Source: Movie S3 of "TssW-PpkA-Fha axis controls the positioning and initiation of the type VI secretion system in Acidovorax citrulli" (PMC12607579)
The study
The T6SS is a contractile, spear-like machine that bacteria use to attack neighbouring cells. The authors ask how three proteins, the kinase PpkA, TssW and Fha, affect where and when it is built in the plant pathogen A. citrulli AAC00-1, including by expressing them from plasmids.

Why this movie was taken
It is the empty-plasmid (pBBR) control for companion movies in which these proteins are expressed from the plasmid. Both markers are chromosomal fusions: sfGFP_TssL (green) labels the T6SS membrane complex that anchors the machine; TssB_mCherry2 (red) labels its contractile sheath. Live cells lie on an agarose pad, imaged by fluorescence microscopy (wide-field according to the methods). The four panels show the same field; from their appearance, left to right: green and red merged, phase contrast with green, green alone, red alone. Printed clock 0 to 300 s; 31 frames, 10 s apart. No scale bar is visible; the field size of the movie is not stated.

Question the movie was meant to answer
In cells carrying only the empty plasmid, where in the cell are the membrane-complex and sheath signals, and how do they change over 5 min?

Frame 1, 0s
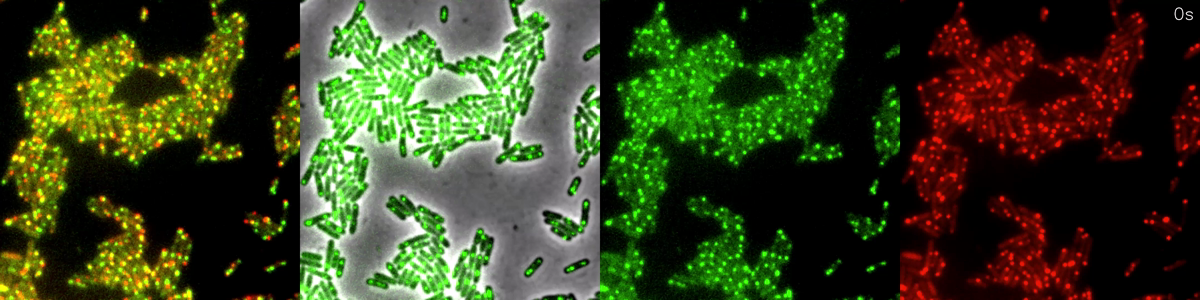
These are rod-shaped *A. citrulli* cells packed side by side in single-layer clusters, with a few isolated cells nearby, and they already hold assembled T6SS parts. In other bacteria, TssL sits in the inner membrane and joins TssJ and TssM in a complex that anchors a baseplate. A sheath of TssB and TssC then polymerises from the baseplate into the cytoplasm around an inner tube, contracts within milliseconds to drive the tube outward, and is dismantled by ClpV for reuse. In *Pseudomonas*, the kinase PpkA phosphorylates Fha to promote assembly. The study asks how PpkA, Fha and TssW set the site and timing here, and these empty-plasmid cells give the baseline.

At 0 s, TssL is concentrated in discrete foci, often one or a few per cell and many near cell ends or edges, over a diffuse signal that is probably unassembled protein plus wide-field blur. TssB also forms compact spots above a dimmer cytoplasmic pool. In the merge some TssB spots coincide with or adjoin TssL foci and others stand apart, so the two structures need not always be paired. Most TssB spots are short, which could mean contracted, newly started or end-on sheaths, or inactive clusters; a single frame cannot separate these.

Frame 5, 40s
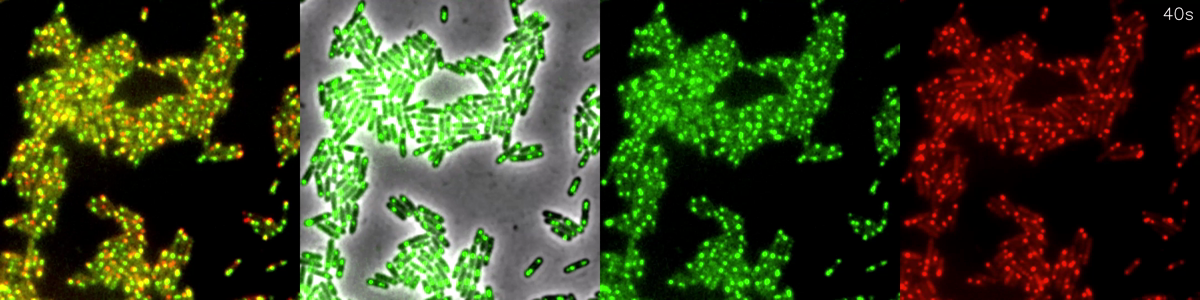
The TssL complexes behave as anchors that mostly outlast these 40 s. About seven in ten of the foci seen at 0 s still have a focus in the same place at 40 s, including those along the edges of the gap in the large cluster. This fits TssL held in a large envelope-spanning complex rather than diffusing freely in the inner membrane. In *Serratia*, too, TssL is roughly fixed in position while sheaths cycle (PMC10618060). One focus beside the gap brightens, perhaps by recruiting TssL. TssL foci sharpen across the whole field over the first 20 to 30 s, though, as the phase image also changes, so focus settling probably explains much of this.

TssB turns over much more. It also stays mainly in compact spots, but fewer than four in ten of the spots at 0 s have a spot in the same place at 40 s. That fits sheath subunits moving between assembled structures and the cytoplasmic pool. I cannot follow a clear extension-contraction cycle: a sheath that assembled and fired between frames would be missed, and inactive TssB clusters remain possible.

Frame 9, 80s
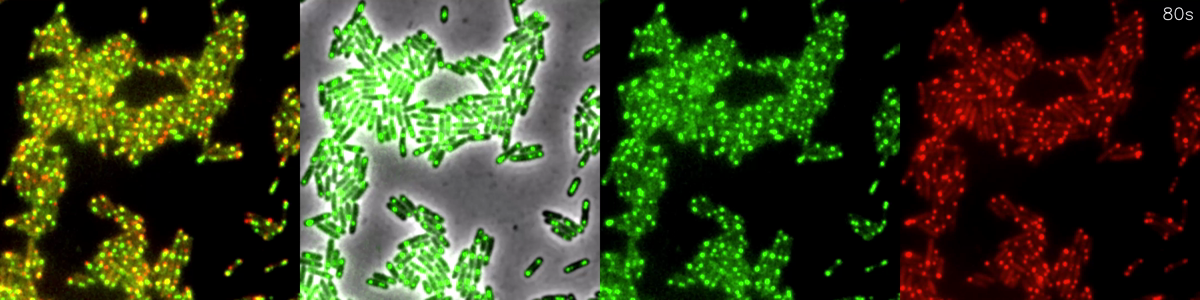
TssB is now clearly the more changeable partner: about two thirds of its spots are found in the same place 10 s later, against more than nine in ten TssL foci. At the gap edge on the broad side of the cluster, TssB brightens on a TssL focus by 50 s, stays compact at 60 s, looks elongated at 70 s and resolves into two neighbouring spots at 80 s. This could be one sheath breaking up or moving, or a second assembling beside it.

In a cell lining the opposite edge, a bright mid-cell TssB spot, still there at 50 s, dims at 60 s, and by 70 to 80 s TssB fills the cell evenly. This looks like a sheath or remnant being dismantled into the cytoplasmic pool, probably by ClpV. A TssL focus meanwhile strengthens at that cell's end from 60 s, perhaps a new membrane complex, though neighbouring cells lie close.

Cells also differ in how they hold TssB. One cell beside the gap keeps a bright, even TssB signal with no obvious spot from 40 to 80 s, and it shows no clear TssL focus either. Its subunits may stay unassembled because no anchor is available, although differing expression could contribute.

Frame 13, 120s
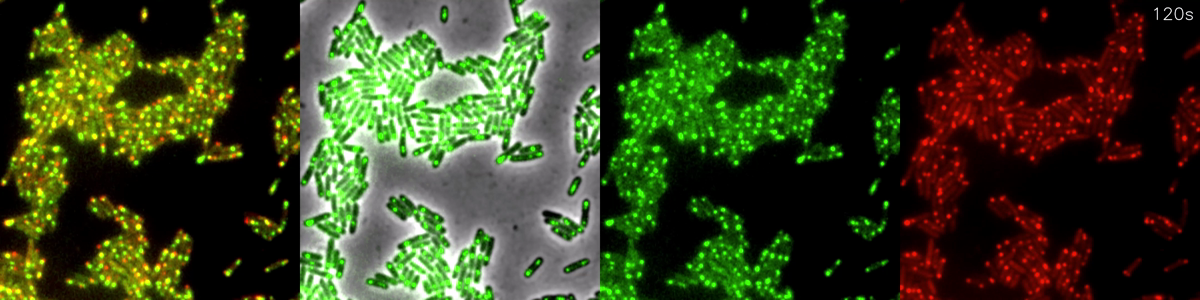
The movie's clearest link between a membrane complex and a sheath comes from the cell lining the gap edge opposite the broad side of the cluster. Its even TssB fill, a long band at 80 to 90 s, fades as a compact TssB spot appears at the cell's end at 90 s and becomes bright by 100 to 110 s. The spot forms beside the TssL focus that had been strengthening at that end since 60 s. The band loses roughly a third of its signal over the same 30 s, so the pool has probably assembled there, on or next to a ready anchor, as a short, end-on or already contracted sheath. A neighbouring cell's spot overlapping this end would look similar.

Elsewhere TssB is lost. On the outer margin of the cell band beyond the gap, a group of bright TssB spots dwindles from 80 to 120 s until about one clear spot remains, while the elongated TssL foci next to it stay put. This local loss fits sheath disassembly, although movement out of focus could contribute.

In a cell of that band, TssB goes from a broad spot at 90 s to a streak along the cell by 110 to 120 s, adjoining a focus containing both markers. This could be a sheath extending, but neighbouring spots merging in the blur would look similar.

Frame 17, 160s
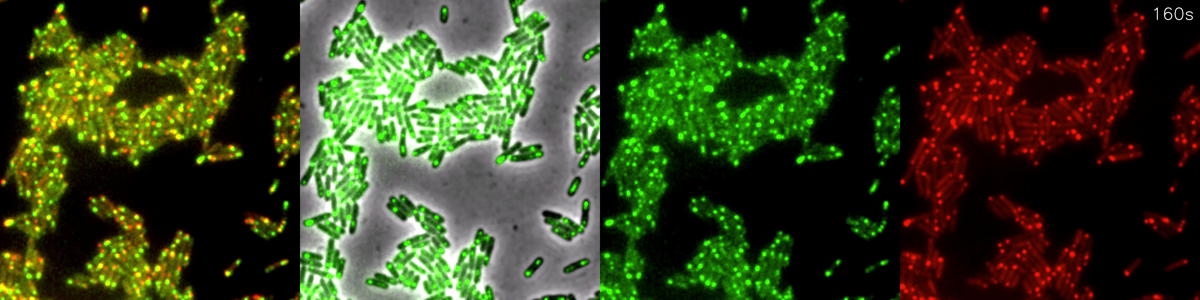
TssB keeps moving between dispersed and compact states within 10 to 20 s, while TssL foci largely hold their places. On the outer margin of the band beyond the gap, one cell shows only a dim, drawn-out TssB signal until 140 s, gains a spot at its end at 150 s and carries a bright, compact one at 160 s. The spot forms on one end of an elongated TssL focus that has been bright and in place throughout, so TssB is gathering at an anchor that was already there. It may be a short or end-on sheath, or the remnant of one that extended and contracted between frames.

What appears to be the streaked cell from my last note goes the other way: the streak becomes two close spots at 130 s, then one bright spot near the cell end from 140 s, still there at 160 s. That fits a sheath contracting and persisting before disassembly, but spots moving together would look alike.

The bright, evenly filled cell beside the gap still has neither a large TssB spot nor a clear TssL focus after two minutes. Abundant TssB alone therefore does not seem enough to build a sheath; a missing anchor may be the limit. Neighbours show no evident lysis.

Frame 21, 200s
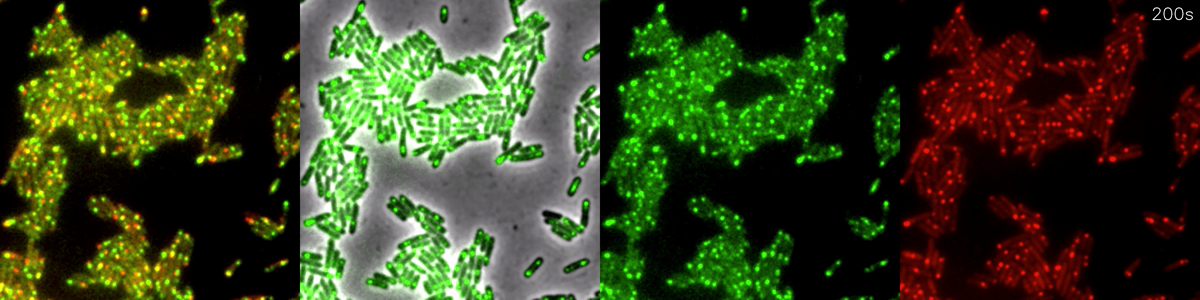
Several sheaths now pass through sequences resembling part of a firing cycle, out of step with one another. In the separate cluster beyond the open area, TssB forms at most a short, dim streak in one cell at 160 s, is a compact bright spot by 170 s, remains until 190 s and is lost at 200 s. The TssL focus beside it becomes weaker and slightly displaced at 190 s and recovers partly by 200 s, so it is not quite unchanged. A drawn-out signal in a nearby cell gives way to a compact spot at 180 s, which persists to 200 s.

Two parallel cells in the cluster nearer the gap give the clearest streaks. Each holds a long TssB streak at 160 to 170 s; one has a bright spot by a TssL focus near its end at 180 s, and the other, still streaked at 190 s, at 200 s. These fit extended sheaths contracting between frames toward an anchor, leaving remnants that ClpV clears over tens of seconds; a dispersed pool clustering could look similar.

At the gap edge on the broad side of the cluster, TssB on a bright TssL focus drops around 180 s as a streak lies beside it, splits into two spots at 190 s and is strong again at 200 s. TssL stays, so the same site may be reloading. No cell visibly lyses.

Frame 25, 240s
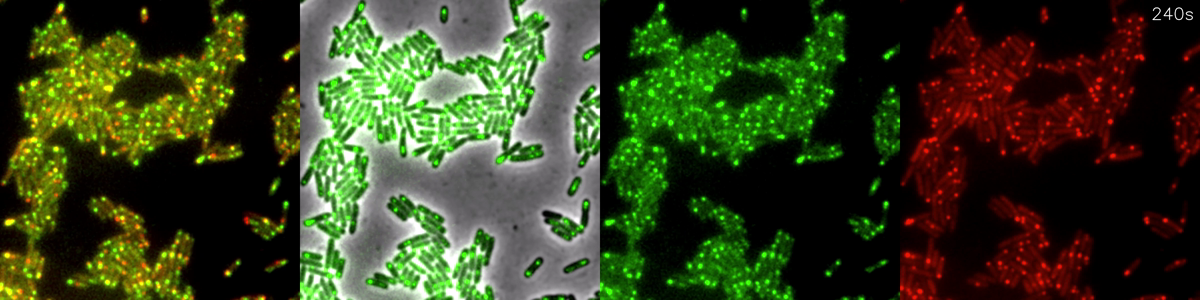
Most TssL complexes keep their positions through another 40 s, about eight in ten, so many now look stable on a timescale of minutes, much longer than TssB. Stability is not universal, however: over any 200 s of the movie so far, only about half the TssL foci keep a focus in place. The large foci at the gap edges and outer cell ends stay put, but their signal is too near display saturation to judge whether they hold their brightness. In the band beyond the gap, one elongated TssL signal resolves into at least two adjoining foci by 240 s, while a nearby uneven focus becomes rounder. Neighbouring complexes separating or coming together could do this, as could blur.

TssB continues to redistribute. At the gap edge on the broad side of the cluster, TssB is strong again on the TssL focus from 200 s and strongest at 220 to 230 s, as expected if one site loads successive sheaths. In the band beside the gap, compact spots become sparser and more cells appear evenly filled. This continues a slow decline in TssB spots since the first minute, and the cells' diffuse TssB falls much less than the spots, so bleaching alone is unlikely; sheath disassembly returning subunits to the cytoplasm is more likely. Many other cells still carry spots, and no cell visibly lyses.

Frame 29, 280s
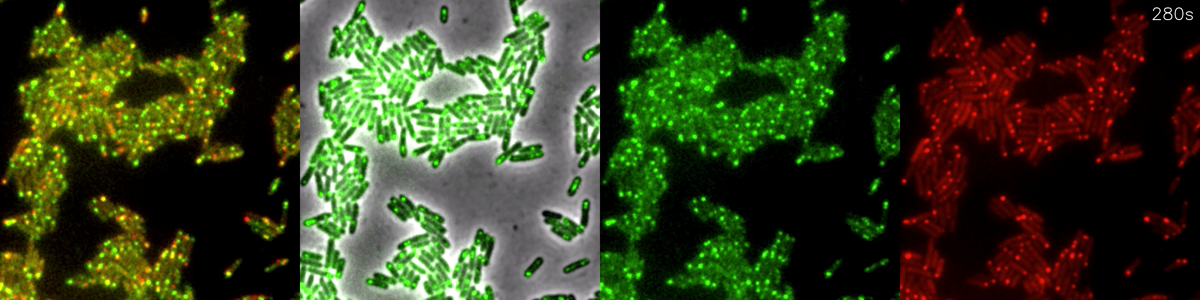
The sheath pool is still turning over, and at one site the anchor changes with it. At the gap edge on the broad side of the cluster, TssB and TssL coincide in one large, bright signal at 240 s, with TssL spread over two adjoining lobes. By 250 s TssB has mostly left and forms a separate spot beside it, where a TssB spot remains through 280 s. One TssL lobe holds its place and brightness, but the outer lobe, where TssB had been strongest, dims by about a quarter over the same 40 s. A sheath may have contracted or come away from its anchor, leaving a remnant awaiting ClpV, with part of the membrane complex then disassembling or shifting; a second sheath starting as the first disassembled would look similar.

TssB also rearranges in a cell in the band beyond the gap, where an ill-defined signal at 260 s becomes a bright streak by 270 s and looks more like two joined spots at 280 s. This could be sheath extension followed by breakup, though neighbouring spots could blur together.

Other TssB spots, including one beside TssL at a protruding cell's end, last the full 40 s, so turnover is uneven: some are probably slow-clearing remnants or inactive clusters. Still no cell visibly lyses.

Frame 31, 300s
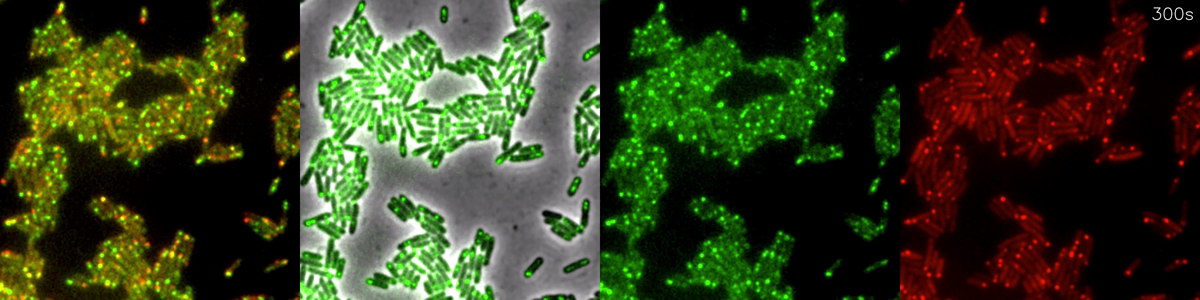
The membrane complexes end the movie partly as they began: many still stand as anchors, but others have gone. The large TssL foci at the gap edges, those lining the nearby band and those at protruding cell ends all hold position from 280 to 300 s. Of the foci bright at 40 to 60 s, however, about a third have faded to near the level around them. TssL dims only by about a sixth overall and the cells stay in steady phase focus, so bleaching or drift does not easily explain this; some complexes have probably disassembled or moved.

TssB changes less conspicuously here. In the streaked cell of the band, the streak is drawn out at 290 s and mostly one compact spot farther along the cell at 300 s, which could be another contraction. Many compact spots persist, including one at the end of a cell in the small separate group. That cell has unusually little TssL signal and no obvious focus at this spot, so the TssB there is probably a detached remnant or inactive cluster, although a dim anchor could be missed.

Over five minutes, then, empty-plasmid cells show TssL foci that mostly last minutes and shorter-lived, unsynchronised TssB structures, about four in ten of which sit on a TssL focus. Firing rates and anchor reuse remain unresolved at 10 s sampling, and no cell visibly lyses.

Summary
*A. citrulli* cells keep most T6SS membrane complexes in place for minutes while the sheath protein turns over on and around them. In other bacteria, TssL's complex holds a baseplate from which a TssB-TssC sheath grows, contracts within milliseconds and is dismantled by ClpV (PMC5511345). Here nine in ten TssL foci are still in place 10 s later and two thirds after 100 s, against about 63% and 28% of TssB spots. Anchors are not permanent: of the foci bright at 40 to 60 s, about a third have faded to near background by the end, more than overall dimming explains.

TssB shifts between compact spots, streaks and a diffuse cytoplasmic pool, out of step between cells. The clearest sequence is in a cell at the gap edge: a TssB spot disperses into the cytoplasm (50 to 80 s), a TssL focus strengthens at the cell's end from 60 s, and a TssB spot forms beside it from 90 s as the pool drops. Streaks give way to compact spots in several cells between 160 and 200 s. TssB spots become fewer through the movie while the diffuse pool changes little, which suggests net disassembly rather than bleaching alone. No cell visibly lyses.

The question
The movie answers this largely. In empty-plasmid cells, TssL forms one or a few foci per cell, many at ends or sides, over a diffuse signal (0, 80 and 160 s). TssB forms compact spots over a cytoplasmic pool; about four in ten lie on a TssL focus, roughly four times chance, and others stand apart. TssL foci mostly stay put, and TssB spots mostly do not. New TssB spots also arise on TssL foci already present more often than chance, as at 150 to 160 s on the outer margin.

Assembly and firing are not resolved. Contraction is too fast for 10 s sampling, and crowding and blur make streaks ambiguous. The plasmid-free wild type in a companion movie shows similar persistence and the same slow loss of TssB spots. Any effect of PpkA, TssW or Fha needs the other companion movies.

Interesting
1. One cell beside the gap stays evenly filled with TssB for all five minutes and shows no clear TssL focus. Lack of an anchor, rather than of sheath protein, may limit assembly. I am confident of this cell but not of the general rule. Measuring total TssB, TssL foci and spots per cell, with a baseplate marker, would test it.

2. Some compact TssB spots stand without an obvious TssL focus, as at one cell end from 280 to 300 s. They may be slowly cleared remnants or inactive clusters. Confidence is low to moderate, since a dim anchor could be missed. ClpV labelling, a non-contractile sheath mutant and photobleaching recovery could separate these.

3. One anchor might serve successive sheaths. On a bright TssL focus at the gap edge, TssB falls by 180 s, is strong again from 200 to 230 s and leaves by 250 s, after which part of the TssL signal dims. Reloading is likely but adjoining foci could mimic it. Imaging sparse cells at one frame per second or faster, with bleaching controls, could show repeated sheath growth from one focus, and whether firing ends an anchor's life.

